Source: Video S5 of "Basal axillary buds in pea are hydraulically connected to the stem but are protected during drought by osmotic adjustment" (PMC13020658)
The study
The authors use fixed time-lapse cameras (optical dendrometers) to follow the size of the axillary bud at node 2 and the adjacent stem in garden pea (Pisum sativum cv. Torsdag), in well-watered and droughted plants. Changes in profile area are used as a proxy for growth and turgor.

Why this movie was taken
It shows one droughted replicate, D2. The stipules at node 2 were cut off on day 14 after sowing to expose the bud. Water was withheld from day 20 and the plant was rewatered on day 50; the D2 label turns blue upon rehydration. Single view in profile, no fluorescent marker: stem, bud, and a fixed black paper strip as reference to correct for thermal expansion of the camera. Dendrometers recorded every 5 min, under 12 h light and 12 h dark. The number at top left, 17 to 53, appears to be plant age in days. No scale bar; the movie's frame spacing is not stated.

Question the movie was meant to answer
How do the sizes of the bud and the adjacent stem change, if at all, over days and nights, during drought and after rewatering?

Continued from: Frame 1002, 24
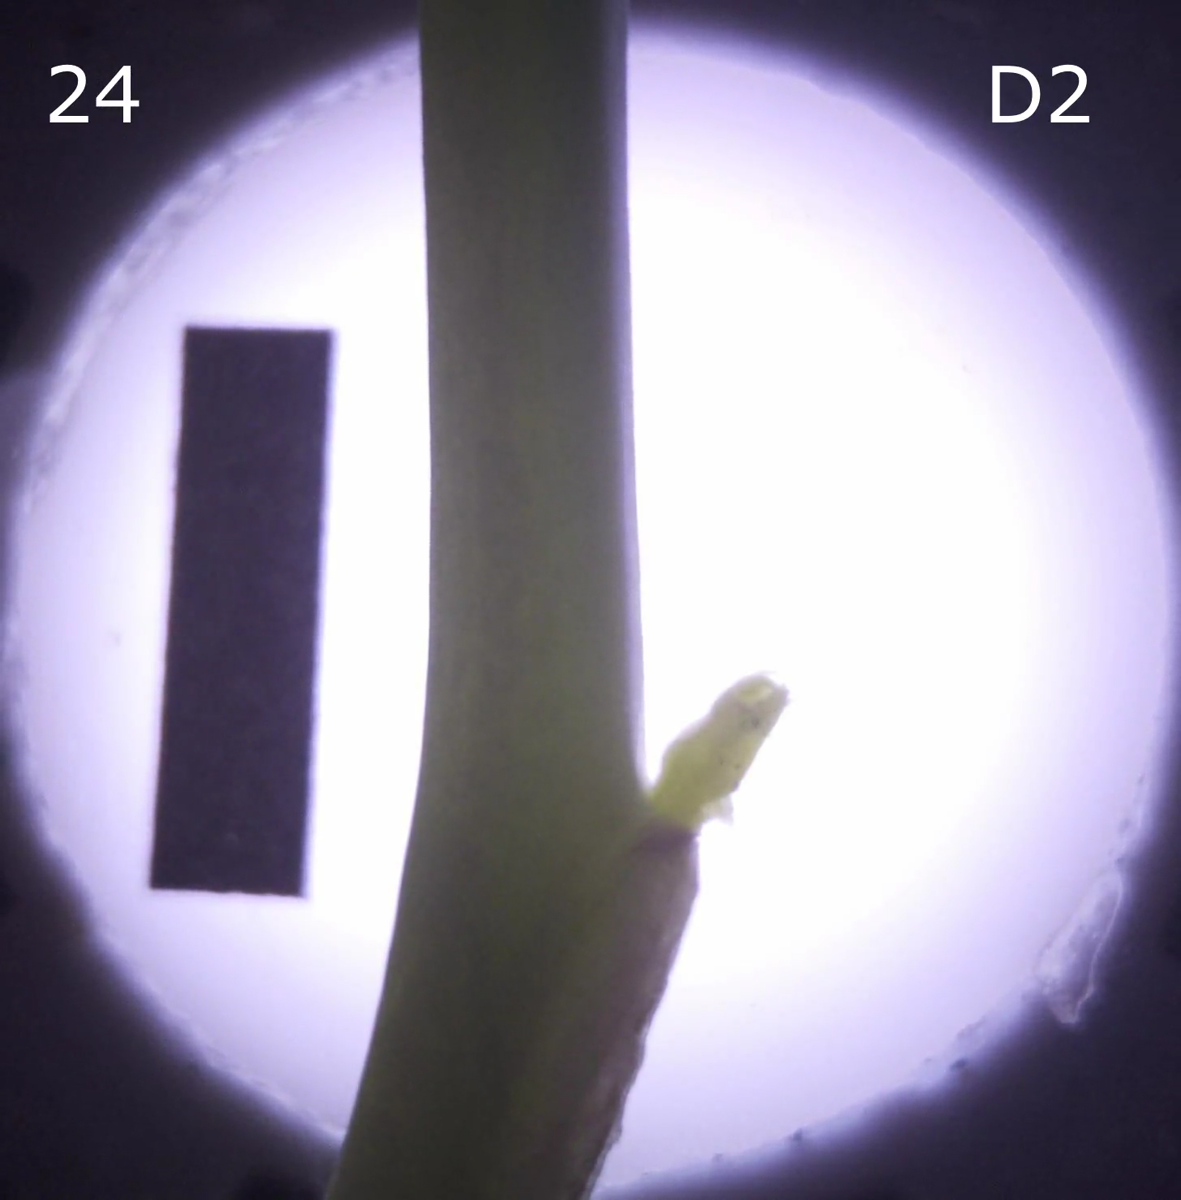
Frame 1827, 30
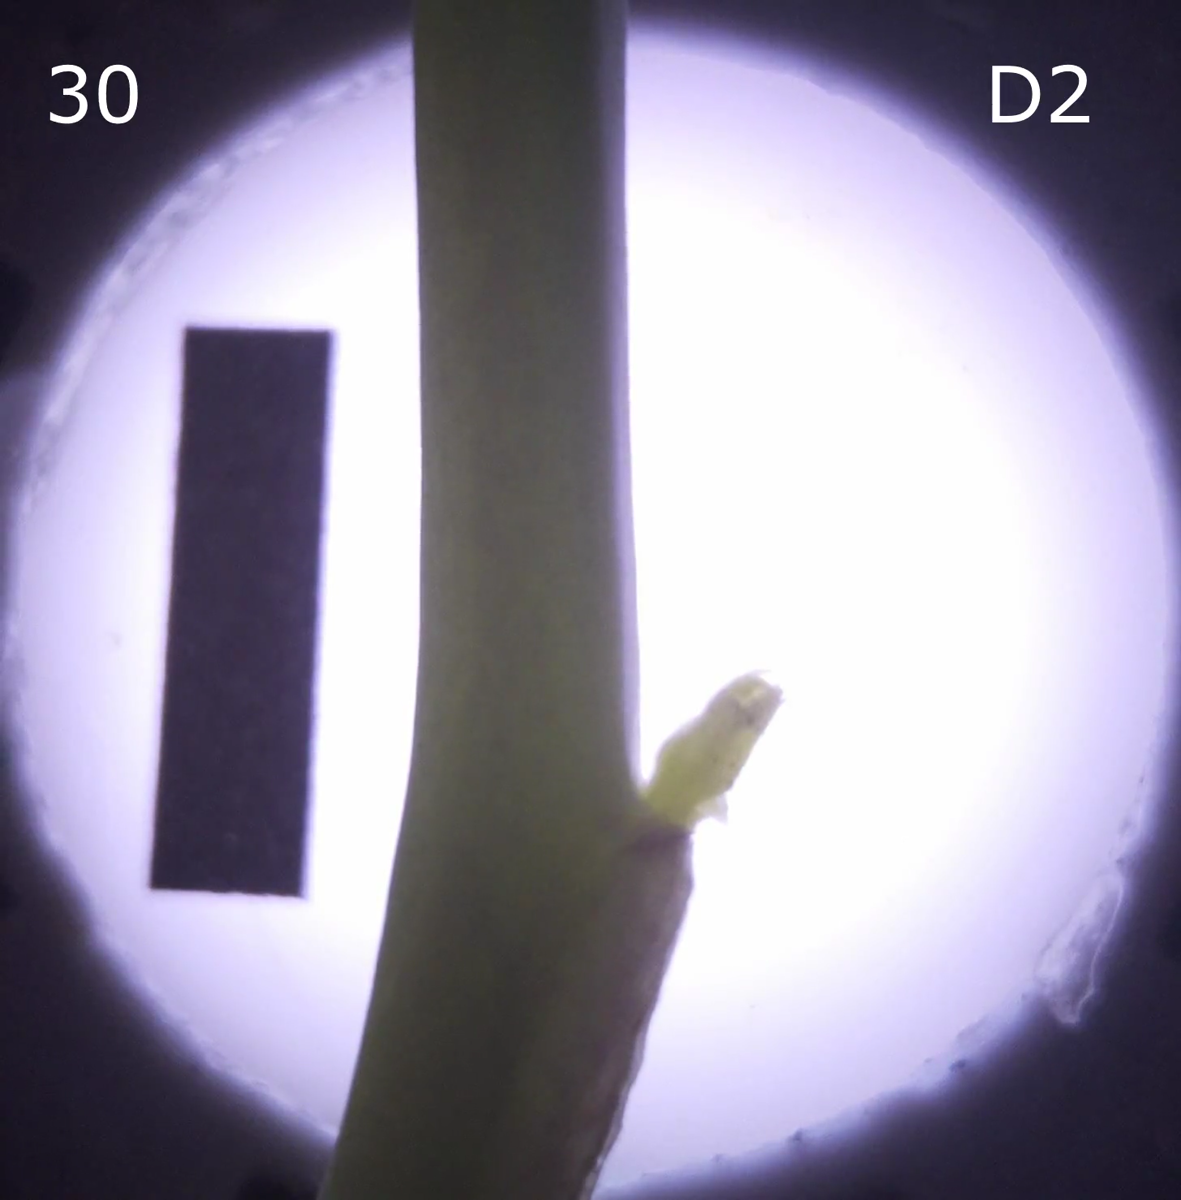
Ten days after watering stopped, the stem is still gaining girth, not draining. Since day 24 it has widened by about 2.5% above the node and by 2–3% or slightly less below it, while the paper strip keeps its size. In each light period it now narrows by about 0.5% and each night gains about 0.8%, so most of the increase is lasting. Cortex and pith cells therefore probably still hold enough turgor for slow radial expansion, perhaps with cambial growth. Remaining soil water, and possibly partial stomatal closure, could be sustaining this, but neither is visible here.

The bud moves with the stem surface and makes no net growth; its length at the end of the night is within about 1–2% of what it was on day 24, and its tip stays closed. It continues to shrink by about 2% of its profile area in the light and recover in the dark, so it exchanges water with the shoot every day without expanding. Full nightly recovery without growth strengthens the case for dormancy through hormonal or sugar control rather than simple lack of water.

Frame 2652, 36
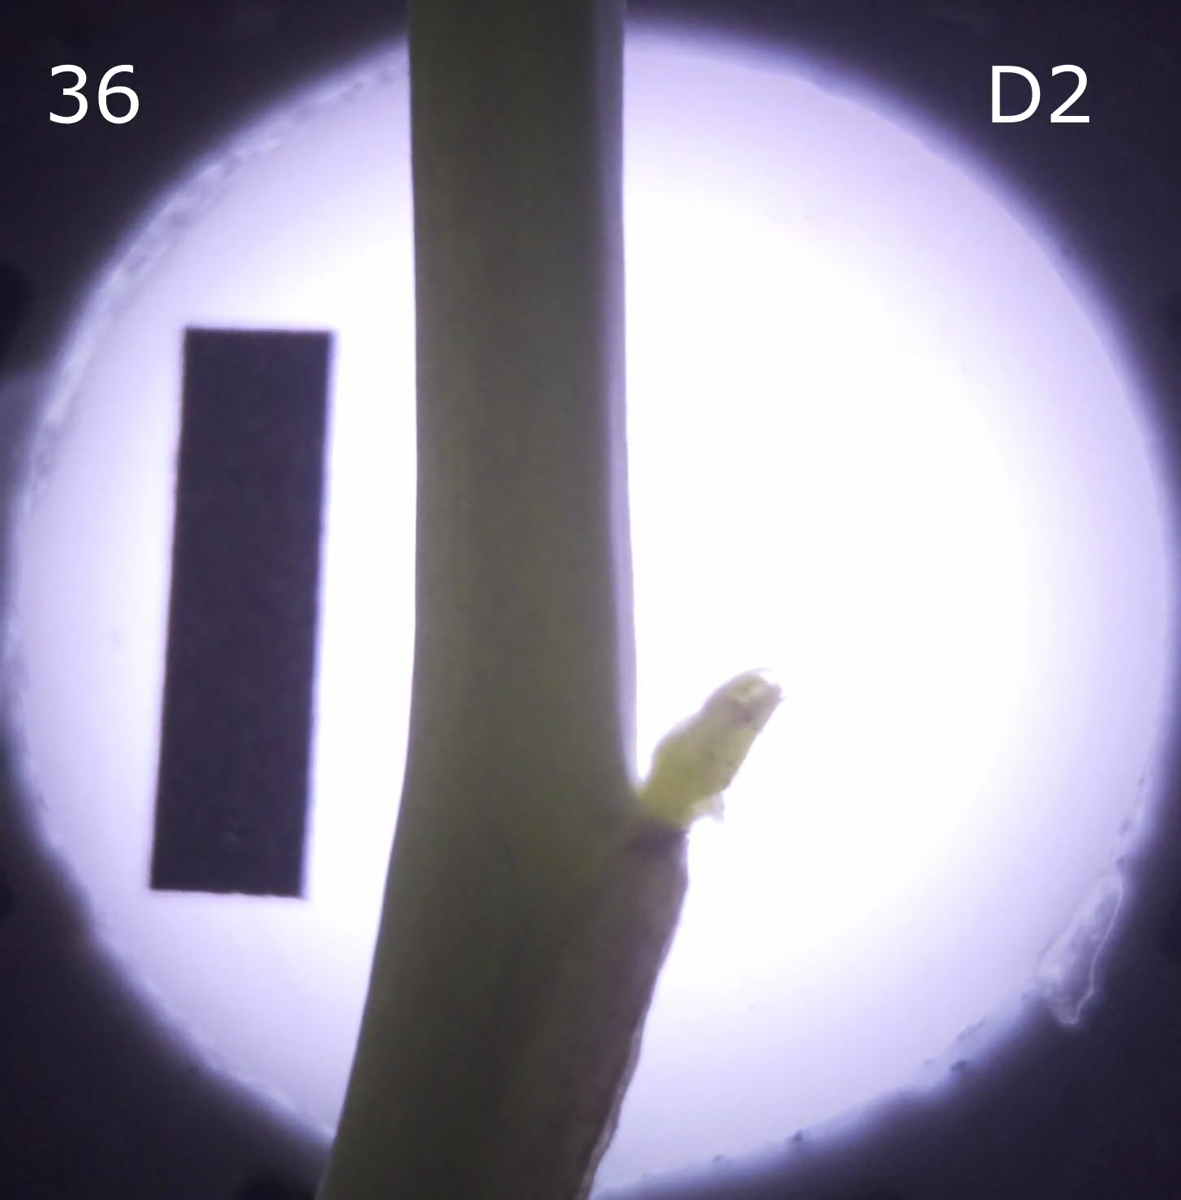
Sixteen days after watering stopped, the stem's growth in girth has ended. It was widest around day 34, and at the end of the night on day 36 it is only about 0.5% wider above the node than on day 30, compared with about 2.5% over the previous six days; the last two days show the first slight decline. Meanwhile its daily rhythm is deepening: it narrows by about 0.9% in the light, against about 0.5% a week earlier, and regains nearly all of that in the dark. The flanks stay smooth.

A stall with larger daily shrinkage fits early water limitation: daytime loss from cortex and pith is rising, and night-time refilling no longer leaves a surplus for wall expansion. In many plants, expansion stops well before tissue collapses. Stem maturation could contribute to the stall, but would not by itself deepen the daily swing.

The bud is only about 2% longer than on day 30, hardly more than its own daily swing, and its tip is still closed. It still shrinks by about 2% of its area in the light and refills at night, so it probably remains dormant and hydrated.

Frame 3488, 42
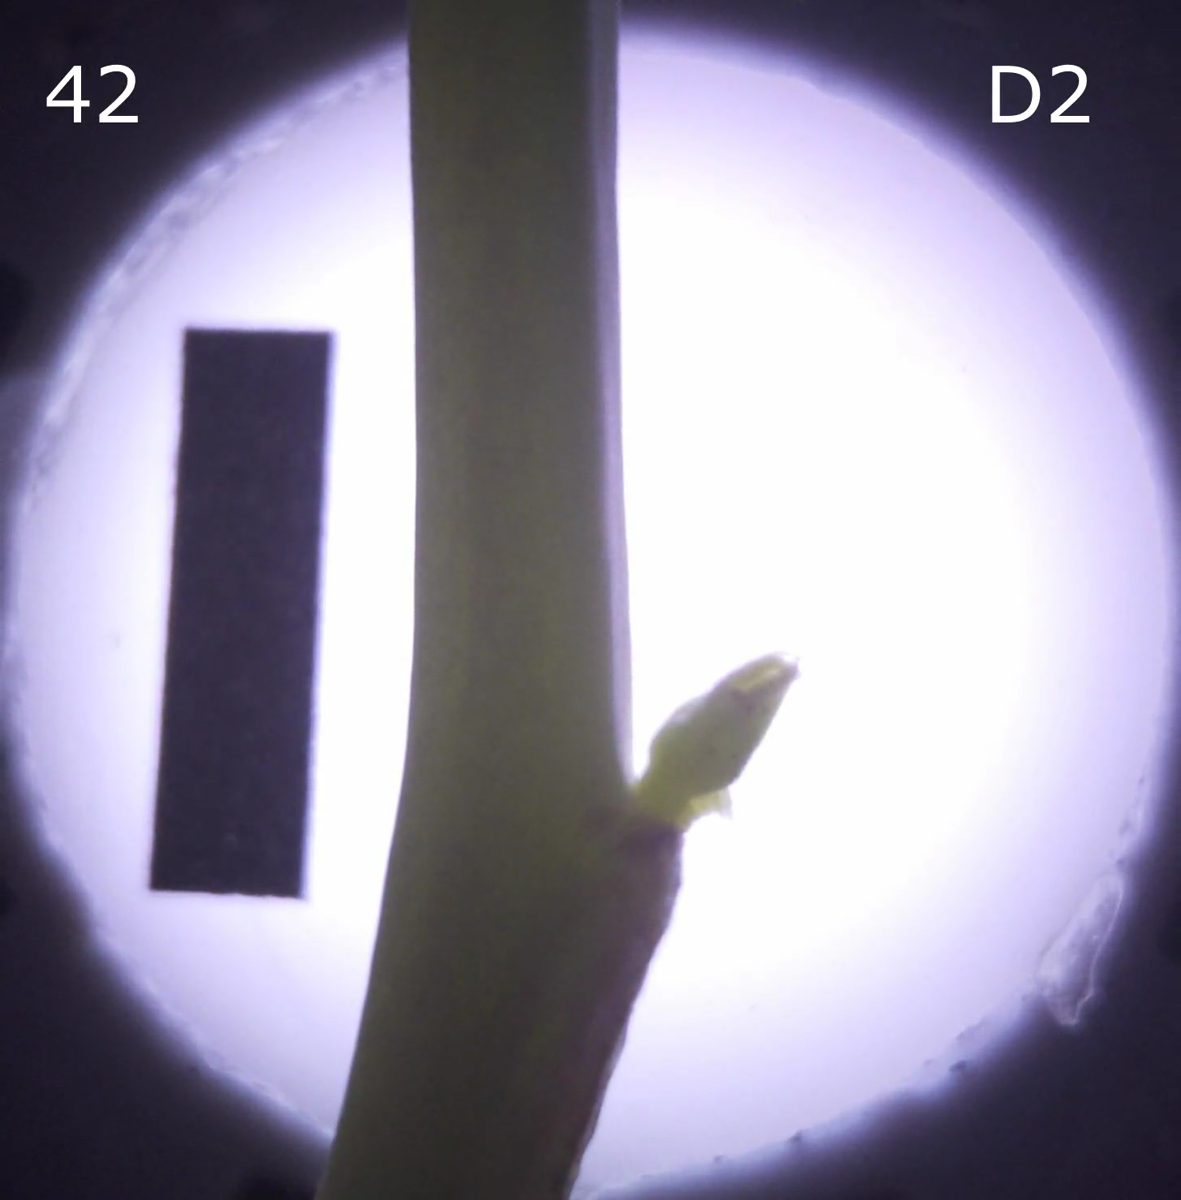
The droughted stem is now losing water while the bud beside it grows, the first clear separation of the two organs. At the end of the night the stem is about 2% narrower above the node than on day 36, and 3–7% narrower below it, mostly by retreat of the bud-bearing flank, while the paper strip stays fixed. Its daily swing has grown to about 3%: the stem drains in the light and refills in the dark, but each night restores slightly less than the day removed. Cortex and pith are thus acting as a water store for transpiration that the drying soil no longer fully repays. Ageing of the cut leaf-base tissue could contribute to the stronger shrinkage beneath the bud.

The bud was flat until late on day 37 and is now about 17% longer and nearly 20% wider, its tip still tapered and unopened. It enlarged almost entirely in the dark, in nightly steps of up to 8% of its area, and stood still in the light. Expansion needs turgor above wall yielding, so the bud probably reached that turgor only at night, when stem tension eased, perhaps helped by solute accumulation. Weaker demand from the shoot tip might also free sugar for it. The last night added only about 4%, so growth is already slowing.

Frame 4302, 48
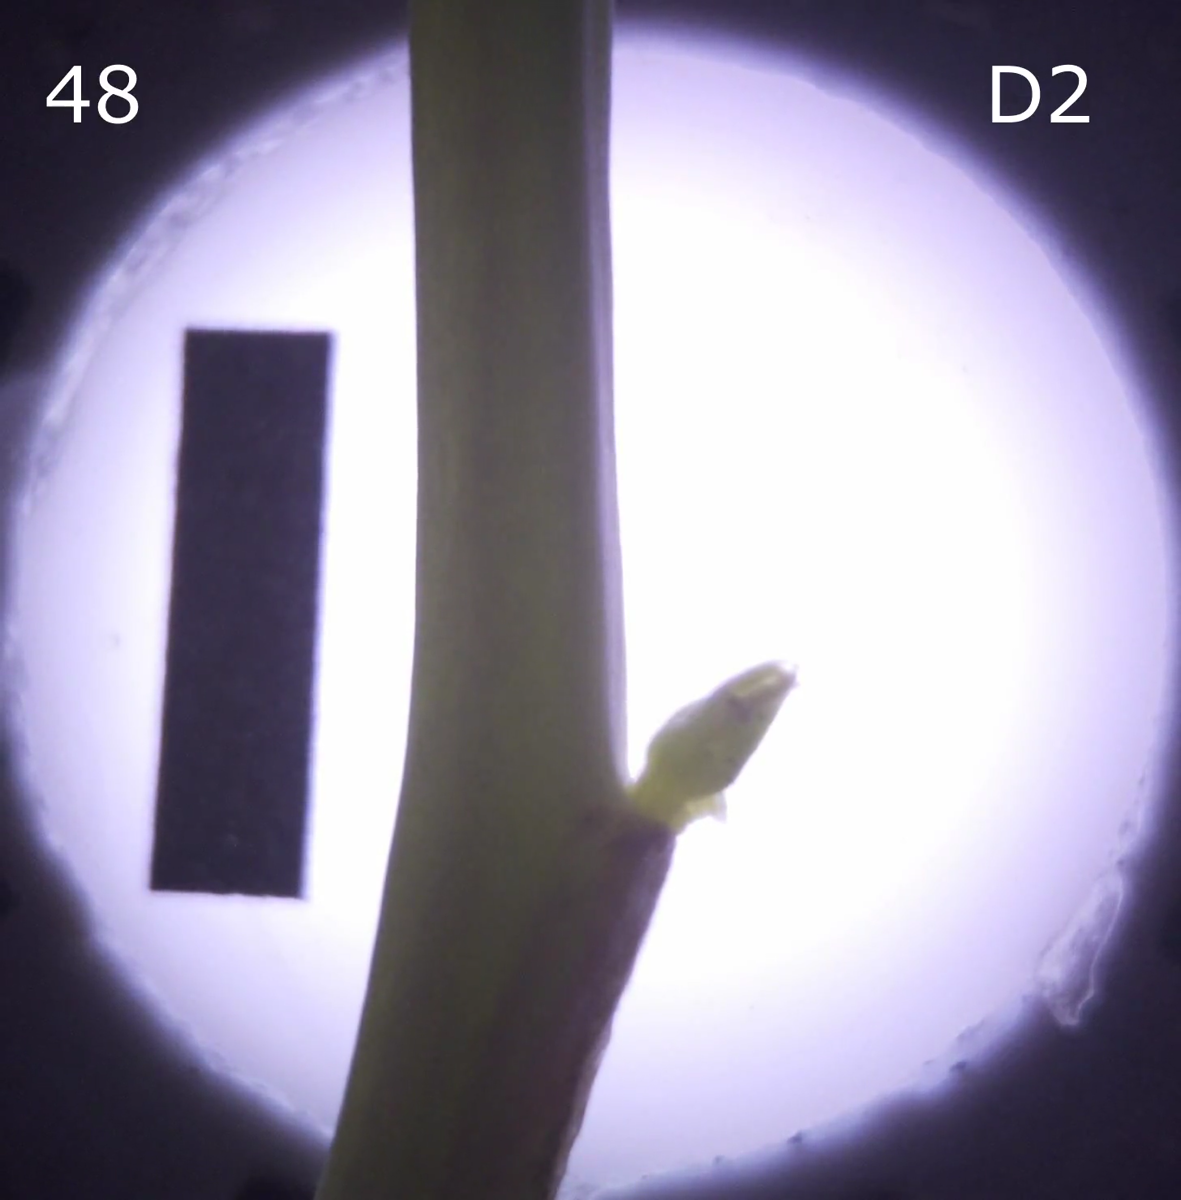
The droughted stem is losing its ability to refill at night, and the bud's growth has stopped. Since day 42 the stem has narrowed by about another 4% above the node and 6% below it, while the paper strip stays fixed. The bud-bearing flank again retreats most, and the bulge beneath the bud has flattened. Until the night before day 47 the stem still shrank by 2–3% in each light period and regained most of it in the dark. In the latest night that recovery almost failed: about 3% was lost on day 47 and less than 0.5% came back above the node. Soil water and the path through the roots can probably no longer refill cortex and pith before the lights return, as described in droughted oaks (PMC13623410).

The bud keeps its length to within about 1%, and is perhaps very slightly slimmer. Its base moves inward with the shrinking stem and its tip dips slightly, so it is being carried and tilted rather than elongating. It still lost 1–2% of its area in each light period and regained it at night, so it keeps exchanging water. Turgor has probably fallen below what wall expansion needs, although limited sugar or hormonal restraint could also stop growth. Without comparable lasting shrinkage, the bud still seems better buffered than the stem, but unchanged size does not prove unchanged turgor.

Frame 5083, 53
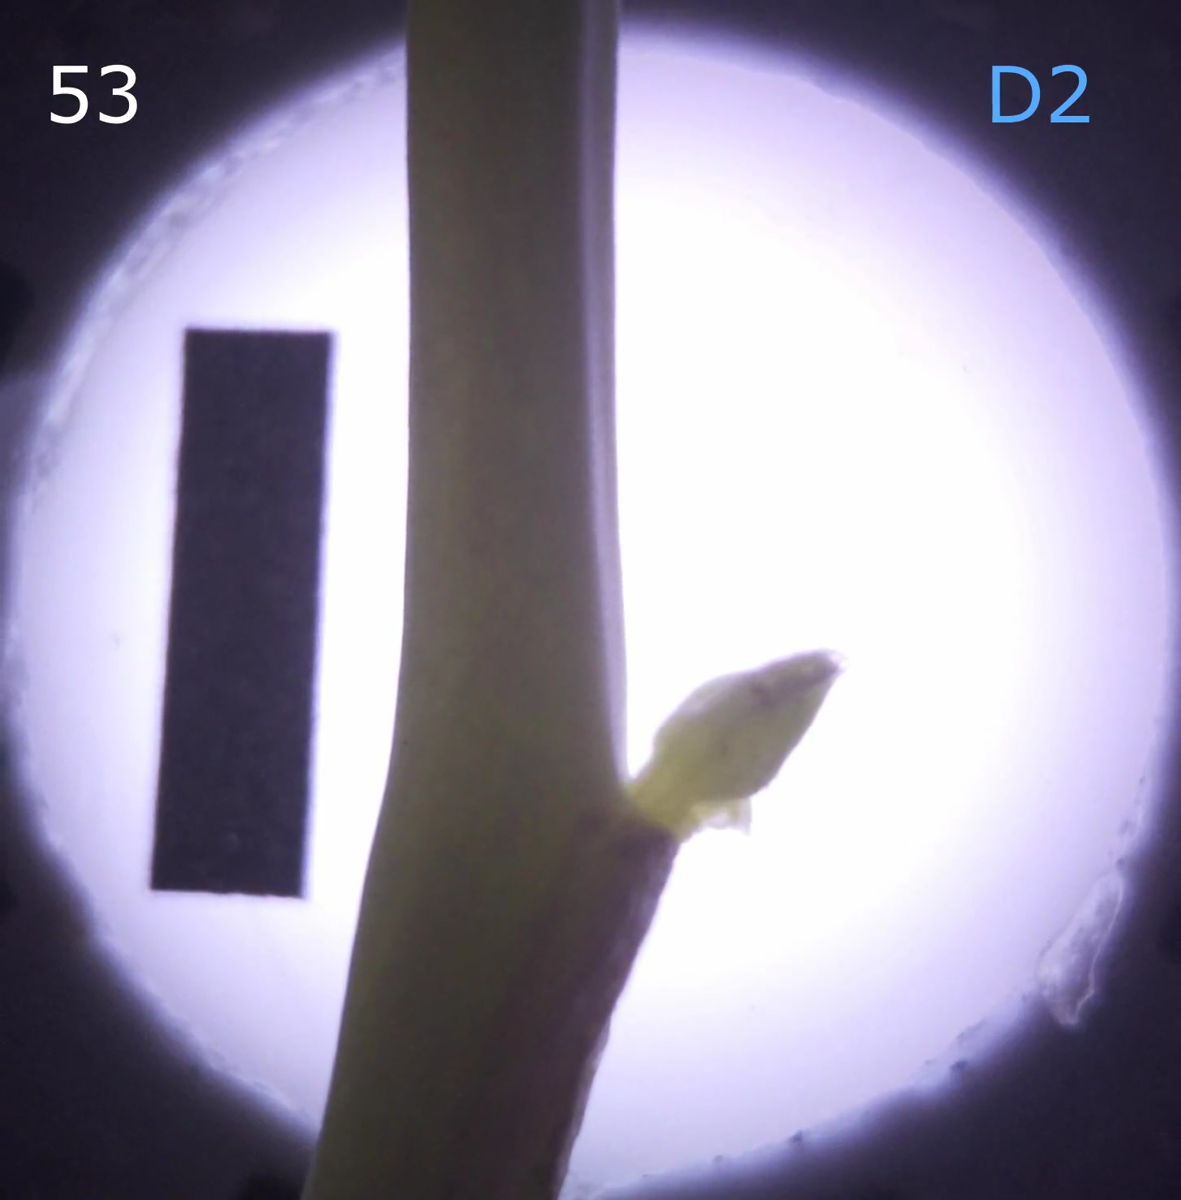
Rewatering refilled the stem within hours and then drove the bud to enlarge for nearly two days. The stem was unchanged until watering early on day 50, then widened by more than 8% above the node in about eight hours, briefly passing its widest size before the deficit. It then slipped back by 2–3%. By day 53 it is about 5% wider above the node than on day 48 and 6–8% wider below, while the paper strip stays fixed. That is most of the width lost since day 36, except low on the bud-bearing side, where less than half has returned. So fast a gain is probably refilling of cortex and pith as xylem tension eased; the slip back may follow returning transpiration. The surface beneath the bud stays uneven, perhaps from lasting damage or ageing.

The bud did not enlarge before watering; it began within a few hours of it and kept going through light and dark until about the end of day 51. It is now a little over 20% longer and about 30% wider than on day 48, with over 50% more profile area, its tip still closed. Because it never visibly shrank, refilling alone does not explain this; restored turgor probably stretched its walls and drove true growth. It then almost stopped, so sustained outgrowth is not evident.

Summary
The axillary bud and its stem draw on the same water stream, but they responded differently. From day 17 the stem kept thickening, even after watering stopped on day 20, gaining about 8% above the node by day 34, so its cortex and pith were probably turgid; the bud stayed closed with no net growth, consistent with dormancy. Stem thickening then ended and its daily shrinkage deepened, to about 3% by days 41–47, as living tissue probably gave up water to xylem under rising tension. Nights restored most of each loss until about day 47, when refilling above the node nearly failed. The bud lengthened by about 17% between late day 37 and day 42, almost entirely at night, then stopped. Watering early on day 50 refilled the stem within about eight hours, past its earlier maximum above the node, before it slipped back. The bud enlarged for nearly two days; by day 53 it was still closed but about 45% longer and twice the profile area of day 17. Turgor, hormones and sugars, which probably set these differences, were not measured.

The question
Largely answered for this plant. Over the drought, the stem grew, then shrank by about 6–7% above the node from its maximum, and mostly recovered; the bud stayed stable, enlarged in mid-drought, paused, then enlarged again. Over days and nights, both organs were smaller in the light and larger in the dark. The stem swing was below about 0.6% while it grew, about 1% by day 35 and 2–3% from day 39, then collapsed around day 48. The bud's profile area swung by roughly 2% a day from about day 20, before the stem's swing was obvious, and by less than 1% on days 48–49, when the stem no longer refilled above the node. A daily sway of the whole shoot and smaller camera movement account for much of the early oscillation in the kymograph. The other movies examined give context: two more droughted plants (D1 and D3) show the same stem collapse, bud enlargement during drought and jump on rewatering, whereas one watered plant (W4) had a stem that thickened by over 40% and a bud that enlarged within the first two days, so D2's early bud stillness was not general.

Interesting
1. The bud enlarged at night while the stem was losing water overall (days 37–42). It may adjust its solutes, or be released as the shoot tip weakens, and reach growing turgor only in the dark. I am sure of the enlargement and its night timing, unsure of the cause. Measure bud osmotic potential, sugars and cell-cycle markers, and compare decapitated or auxin-treated plants.

2. The tissue beneath the bud lost its pale rough rim around day 21, darkened mostly between days 33 and 45, shrank most and stayed uneven after rewatering. Ageing or drying of leaf-base tissue cut on day 14 could mimic stem water loss. The pattern is clear, the cause uncertain. Compare uncut and watered cut plants, with sections and viability stains.

3. A pale, translucent strip along the bud-side flank above the node widened gradually through the drought and was widest at day 53. Because it was already widening before rewatering, refilling alone cannot explain it; a stem ridge exposed by slight twisting, or cortex changed by shrinkage, could. Confidence is low. Repeated micro-CT or a second camera angle would distinguish these.

